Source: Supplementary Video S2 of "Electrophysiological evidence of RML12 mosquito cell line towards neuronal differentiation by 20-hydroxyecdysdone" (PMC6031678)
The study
The authors treat the Aedes albopictus larval cell line RML12 with the hormone in serum-free medium and ask how far the cells resemble neurons, using morphology, time-lapse filming and microelectrode-array recording. Primary mosquito neurons serve as the reference.

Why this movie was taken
It is the primary-neuron reference in a set of three time-lapses; the other two show untreated and hormone-treated RML12 cells. Brains of adult female Aedes aegypti were dissected, 15 to 20 pooled, dissociated by repeated trituration and plated in a well. Filming began 24 hours after seeding. The methods say pictures were taken every minute for about 3 days, with 40 cells tracked per video over 3,900 frames; this file has only about 99 frames, so its frame interval is unsure. Single greyscale view with a round illuminated field; no fluorescent marker is described for the time-lapses. No clock or scale bar is visible in the first and last frames.

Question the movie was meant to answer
What shapes do cultured primary mosquito neurons take, and how do the cells and their shapes behave over time, including how far cells travel?

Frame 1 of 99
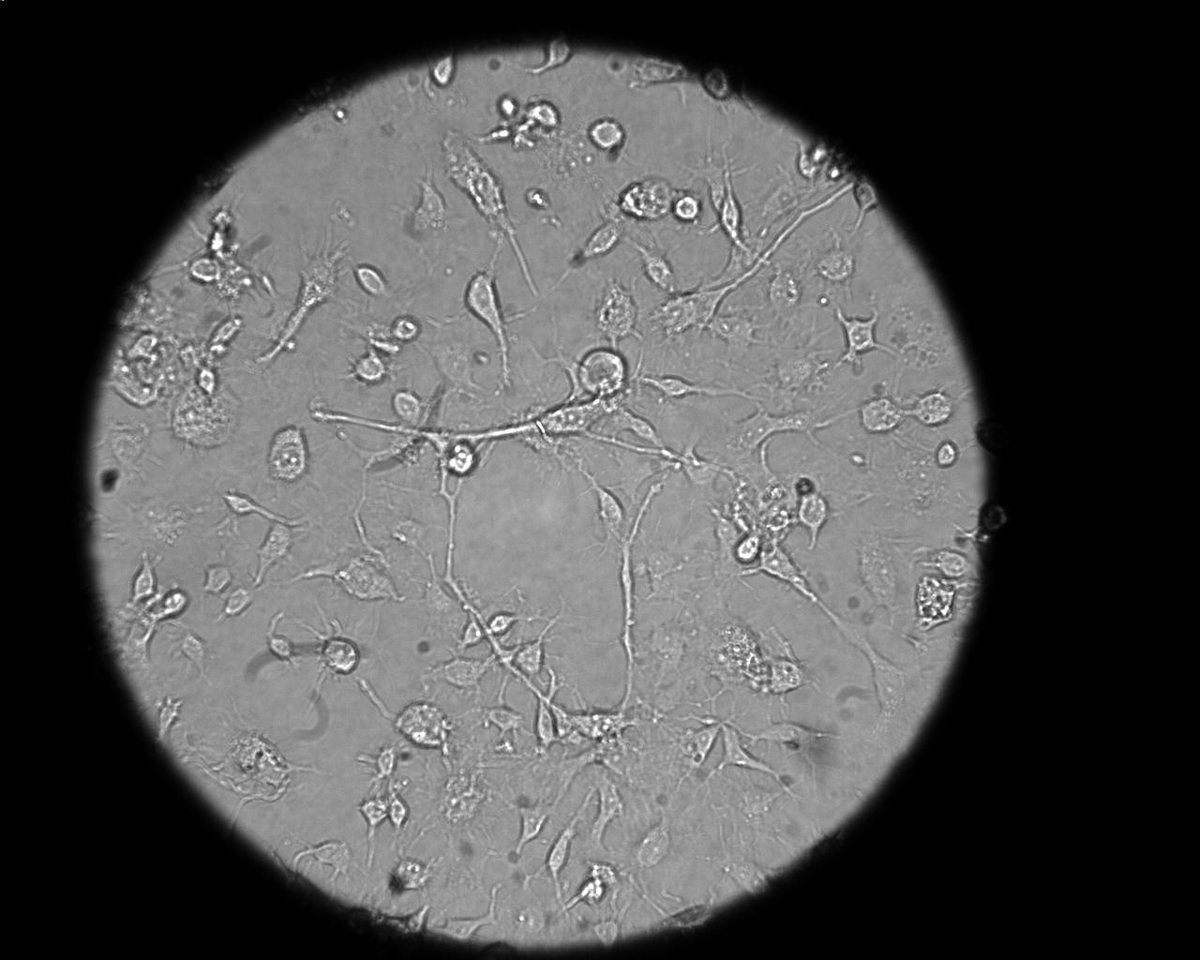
These are cells from adult female Aedes aegypti brains, torn from their connections by trituration and filmed from 24 hours after plating. An insect brain supplies neurons, glia and some tracheal and sheath cells, and without a marker only shape can suggest which is which. Most insect neurons are unipolar in the brain, with one neurite leaving the soma and branching into dendrites and axon. Dissociation shears that neurite off, and in other insect cultures surviving neurons adhere and regrow processes through actin-rich growth cones backed by microtubules. The movie asks what shapes such cells take, how stable those shapes are, and how far the somata travel.

The culture has already attached and grown processes. Some cells are teardrop-shaped with a single tapering neurite, others are spindles with a process at each end, and others are star-shaped with several short arms. One rounded cell radiates fine processes all around its soma, one of them apparently touching a smaller neighbour. Thick, branched cables many cell bodies long link cells across the centre; they are probably neurites or bundles of them, though glial extensions or carried-over tracheal tissue are possible. Broad, flat, granular cells may be glia, while refractile round cells and clumps are probably unattached, dying or debris. One frame cannot show whether these processes are growing, or whether contacts are synapses.

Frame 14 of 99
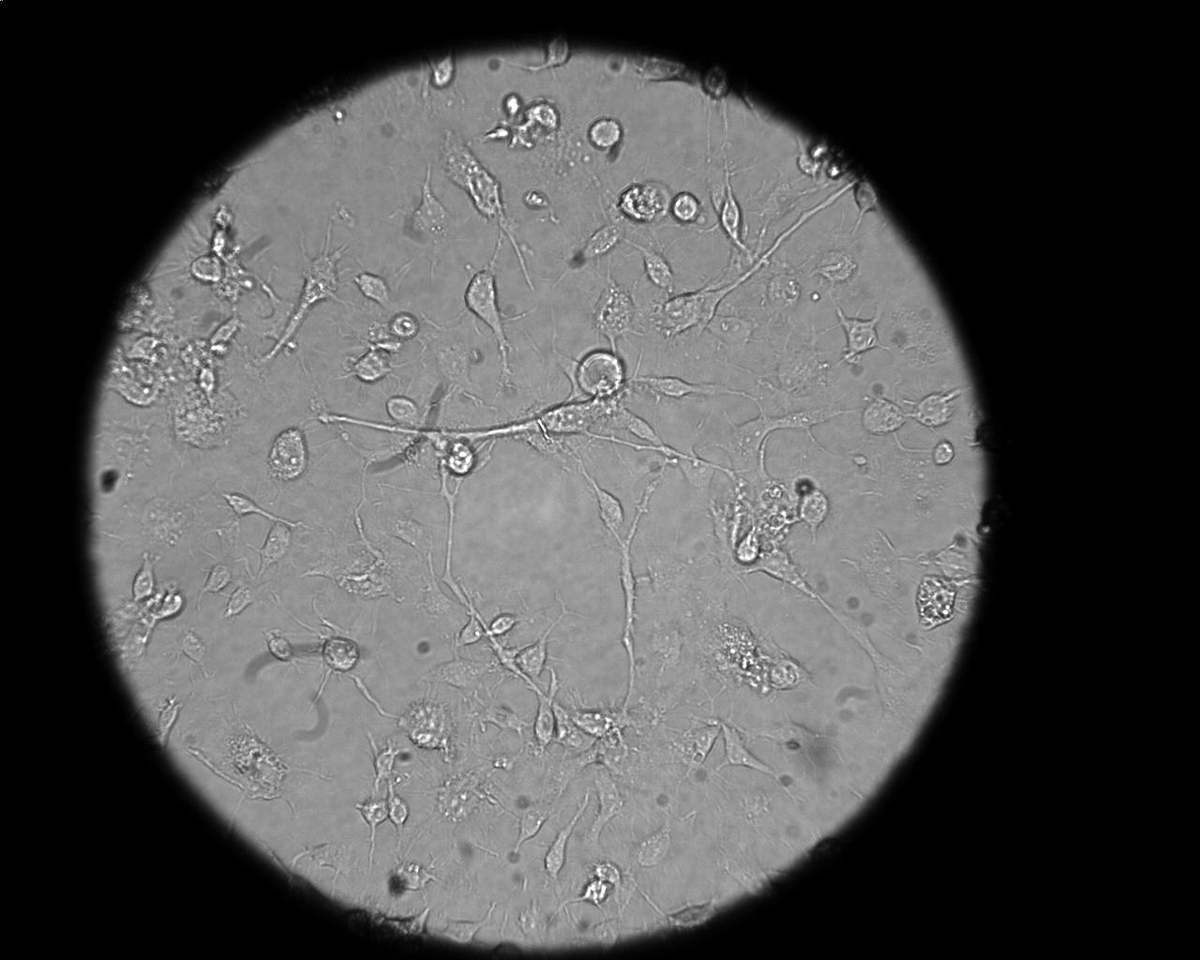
The neurons are holding their places while their edges and some of their processes remodel. The teardrop cell near the centre, the small spindles and the long cables keep nearly the same positions, so over this stretch neurite-bearing somata travel little. Adhesion and microtubule-filled shafts probably anchor them, while actin turnover reshapes the margins. Right of centre, a fine arm from a flat, branched cell above the granular clump spans the gap to the nearer of two paired cells, and that link lasts the interval.

Change is clearest in the less neuron-like cells. The broad spindle left of the central cable contracts its body and flattens into a granular patch, while its thick side process thins but persists. The granular cell below the radiating neuron also looks flatter, and its process still points at that neuron; contact is not certain. The large granular cell near the lower-left edge gathers its rounded skirt into a narrow ridge, suggesting lamellar retraction. Among the compact cells, one initially round, spiky cell left of centre becomes elongated, consistent with spreading.

A single focus step at the last frame makes every cell look thinner, so only changes already visible before it count.

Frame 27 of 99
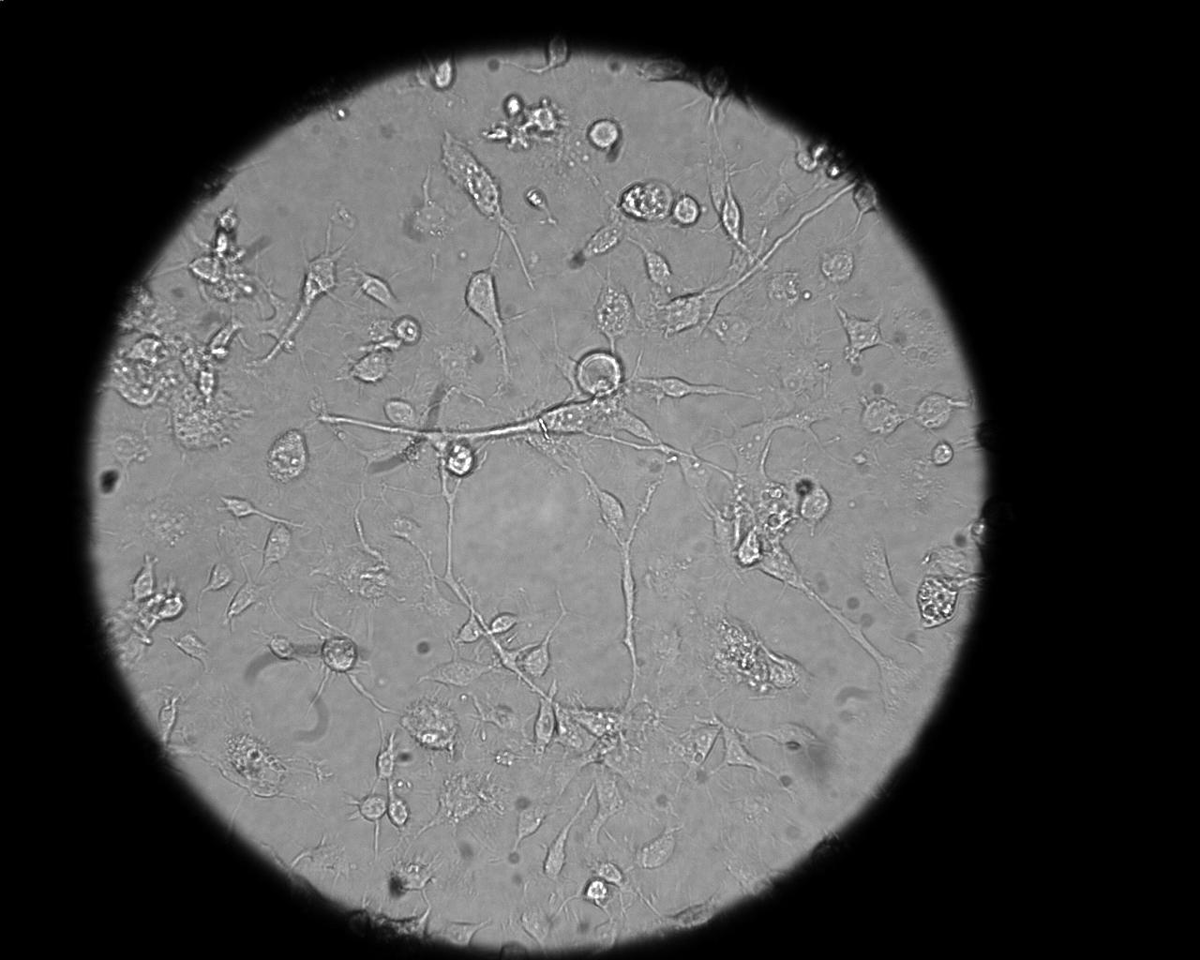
The cultured cells keep their somata in place while several fine links between them let go. The flat, branched cell above the granular clump gradually loses the thin arm that reached the nearer of the paired cells, so that a frayed end faces an open gap. That paired cell also loses the curved process that ran to a small round cell, although the neck joining the pair and the partner's stout outer process persist. Near the right rim, a cell pulls back the processes it had laid against a faint flat cell, which then sharpens into a spindle-like outline. Weakening adhesion with actomyosin pulling would explain these withdrawals. The broad spindle left of the central cable now gives up its thick side process too.

The long process beside the granular clump gathers its middle into a firmer, thicker shaft, but the flat fan at its far end was already spread and gains no ground. The fan could be a growth cone, or the flattened part of a separate cell.

Elsewhere protrusion continues: the large granular cell near the lower-left edge puts out a branched arm. The teardrop cell and central cables barely change, so thick neurites look more durable than fine ones.

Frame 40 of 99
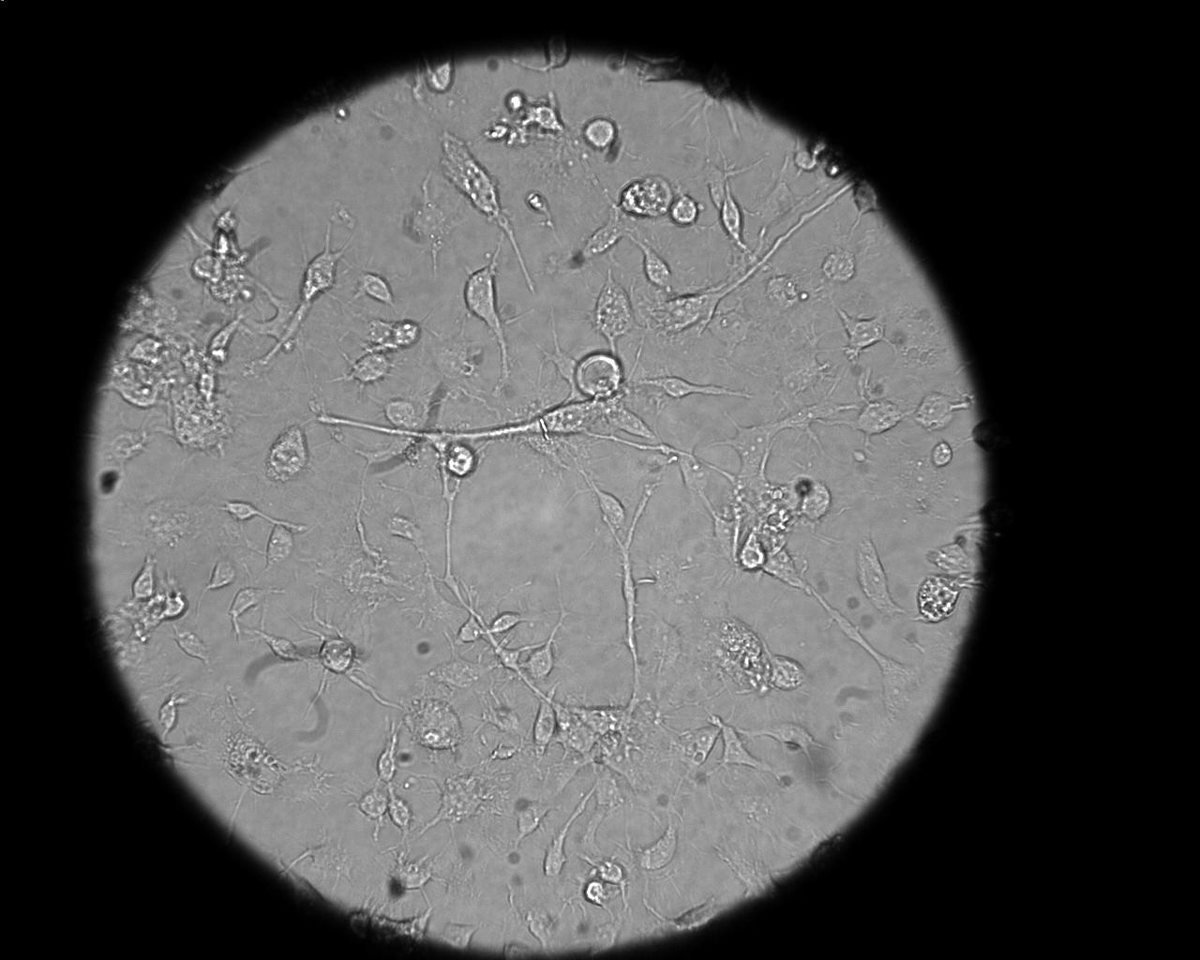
The cells are making and breaking long-range links while their somata stay almost still. Near the upper-right rim, the spindle cell loses the long, paired strands that ran outward to the rim. By mid-interval the span has opened, leaving short branches at the spindle and a spiky fan at the rim. Detachment followed by actomyosin-driven retraction would explain this.

Meanwhile the flat, branched cell above the granular clump rebuilds its lost link to the nearer of the paired cells. Its outer arm and a second, lower strand both reach that cell, which has also put out short processes. Both cells probably contribute to closing the gap, but meeting is not evidence of a synapse, and the flat cell may be glial. From the same arm a fine strand also rises toward the small star-shaped cell above, and by the end it nearly spans the distance.

The radiating neuron's small neighbour changes from oval to spindle-shaped, and a cell just above it grows a bent process. The teardrop cell and central cables persist, so remodelling is local.

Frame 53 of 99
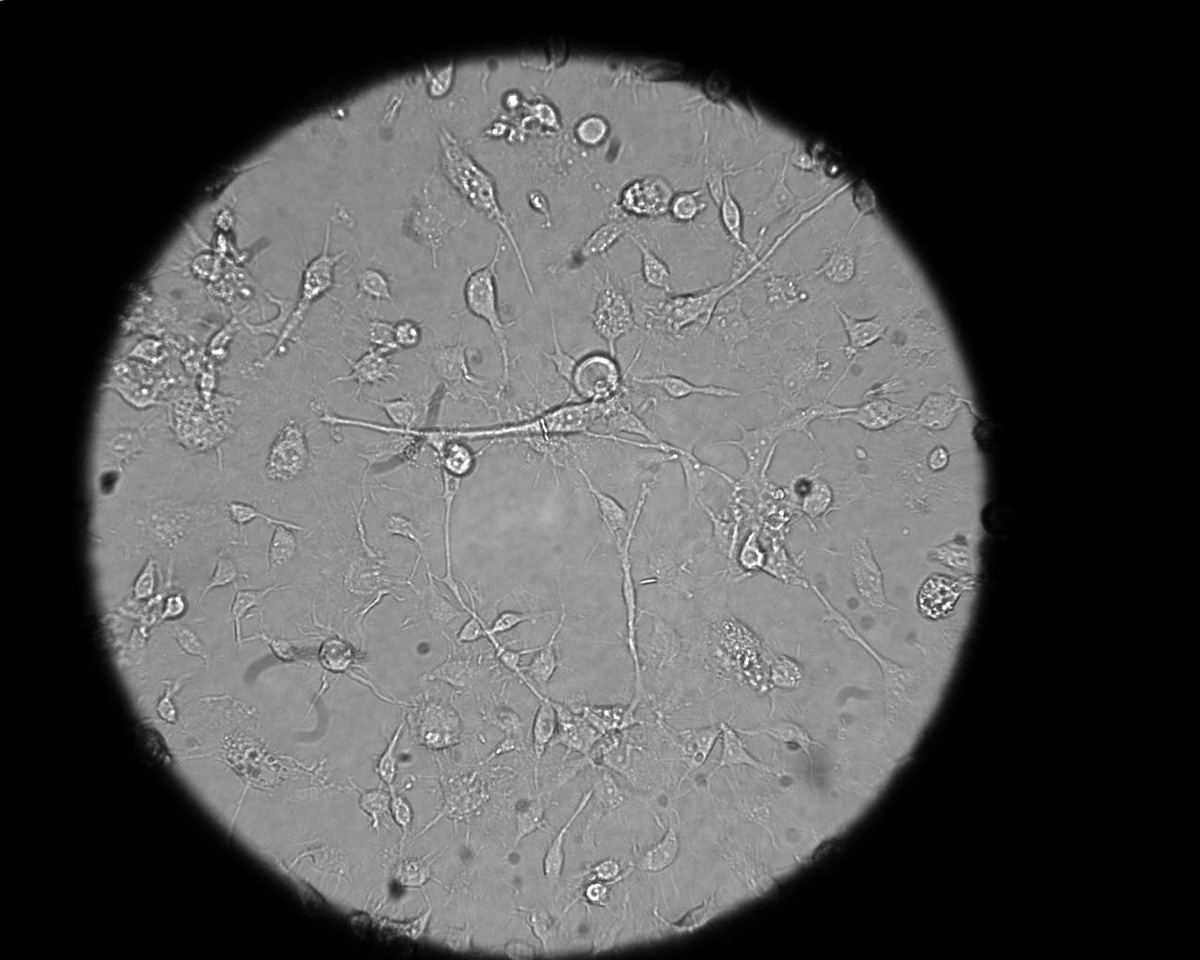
The cultured cells are now consolidating one link and adding another, again without moving their somata. The flat, branched cell above the granular clump keeps its arm against the nearer of the paired cells, and the junction now looks like a continuous bridge, so last interval's meeting has lasted. Early in this interval, the strand between that arm and the small star-shaped cell above becomes continuous and thicker. Because it first showed on the arm's side, either cell may have supplied it, and touching or crossing is all that can be seen. The nearer paired cell also raises a tuft of long spikes, which sweeps round toward its partner.

Elsewhere, the broad granular cell left of the central cable extends a thick process toward the radiating neuron. The oval cell left of the teardrop neuron rounds up but keeps a short point, and a small cell left of the central vertical cable draws out a bent process. The large granular cell near the lower-left edge extends ragged arms further toward neighbouring cells; this broad, shifting form suits glia, though that remains a guess. The teardrop neuron and central cables persist.

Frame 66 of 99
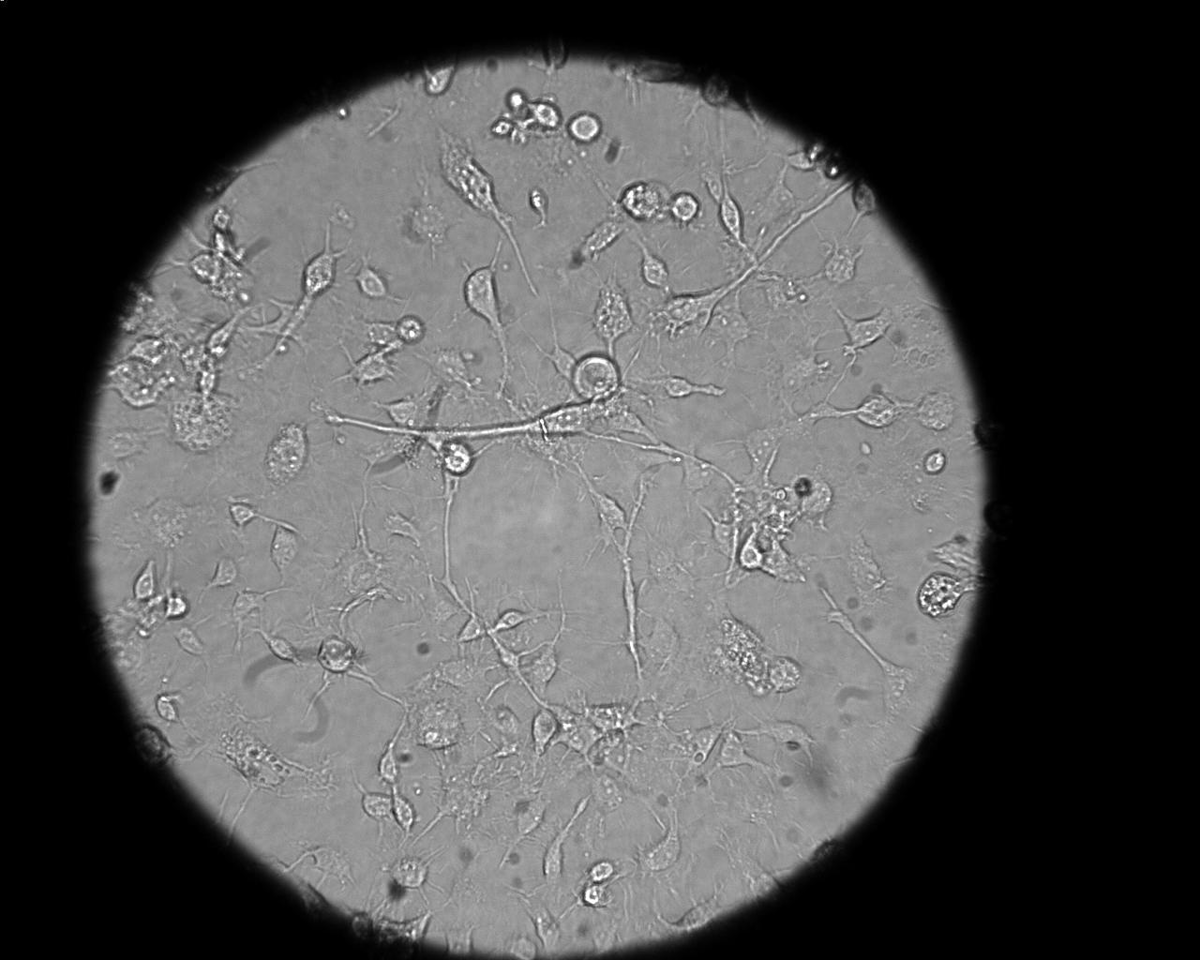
The neurons and their neighbours are remodelling several links while their somata stay put. The long process running from the granular clump to the fan-like tip now has a clear gap at its clump end, where the cell beside the clump looks blunter. The shaft and fan remain in place, so the join probably let go or the shaft thinned and broke there. The swelling along the shaft sprouts short side branches, so it may belong to a separate spindle cell and not to the clump cell.

The bridge to the nearer paired cell survives but changes form. On the flat cell's side it narrows to a fine, beaded strand as that cell's body shrinks, while the paired cell's side tapers into one firm process, consistent with membrane withdrawing under tension. The paired cell's tuft of spikes condenses into a stout process that lies down on its partner and strengthens the neck already joining them.

The thick process from the broad granular cell left of the central cable meets the rays of the radiating neuron. Other outgrowth is reversible: the small cell left of the vertical cable loses its bent process, which shrinks to a bead, while the oval cell near the lower edge lengthens its point. The teardrop neuron and main cables persist.

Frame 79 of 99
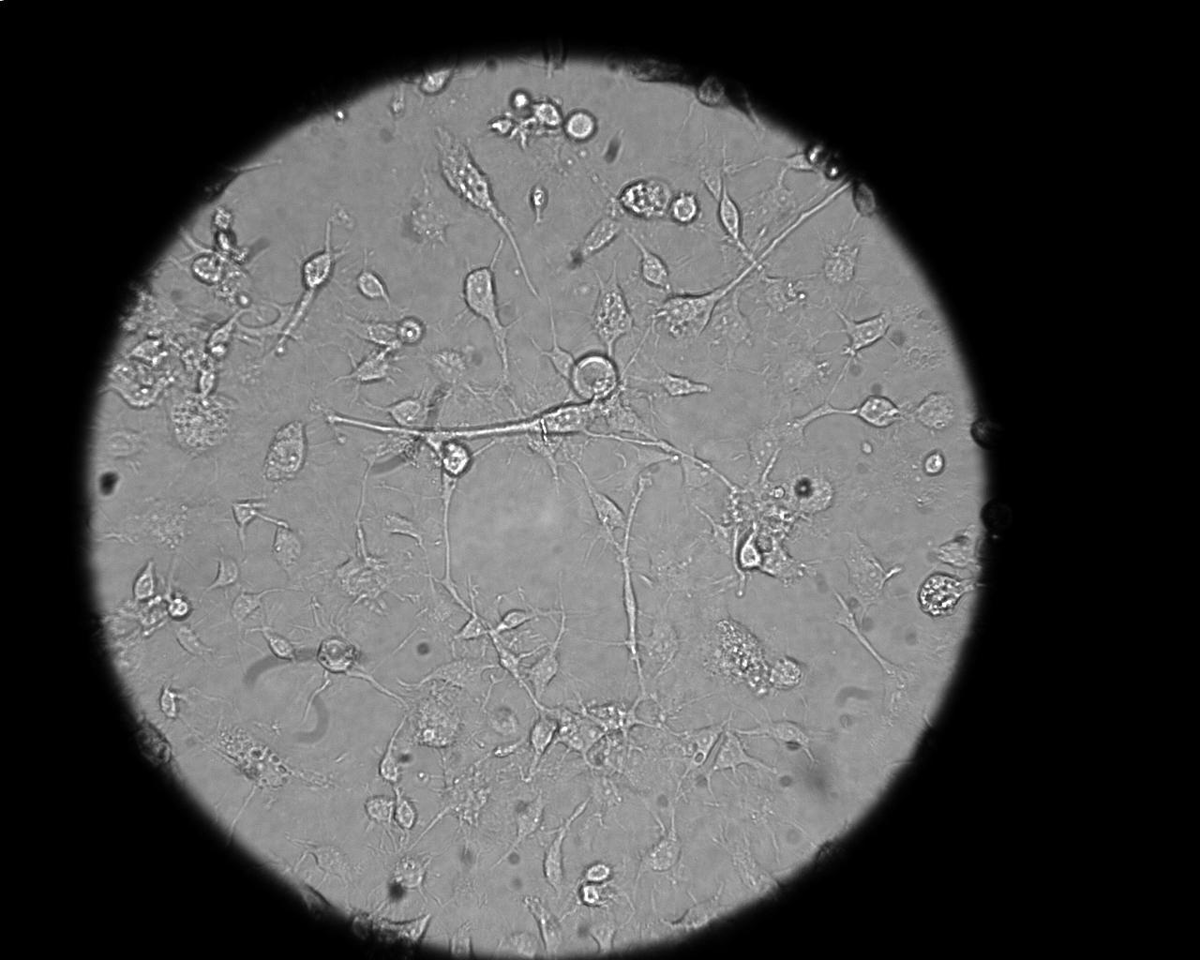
The neurons and their neighbours are mostly withdrawing or thinning links this time, with most somata still anchored. The flat, branched cell above the granular clump fades further, but the bridge holds: the nearer paired cell's process still runs to a fork, where one branch joins the star-shaped cell's strand and the other continues as beads toward the flat cell. The bridge now looks like one taut process of the paired cell with a weak far end.

The shaft left free by the clump shortens further at that end, while its fan at the far end thins and shrinks. Its movement independent of the clump supports a separate spindle cell, and loss of adhesion with actomyosin pulling would explain retraction at both ends. The small spindle right of the large round cell also draws in its outer process and becomes wedge-shaped. The broad granular cell left of the central cable pulls back the thick process that had met the radiating neuron.

Some cells still protrude. Fine processes fan out from the base of the clump toward the vertical cable, beside a blunt stub that ends in a bright knob. A thin, straight strand lengthens toward the radiating neuron from the cable side, the faint flat cell beyond the clump raises a sharp spur, perhaps a ruffle, and an oval cell near the lower cluster lengthens downward. The teardrop neuron and main cables persist.

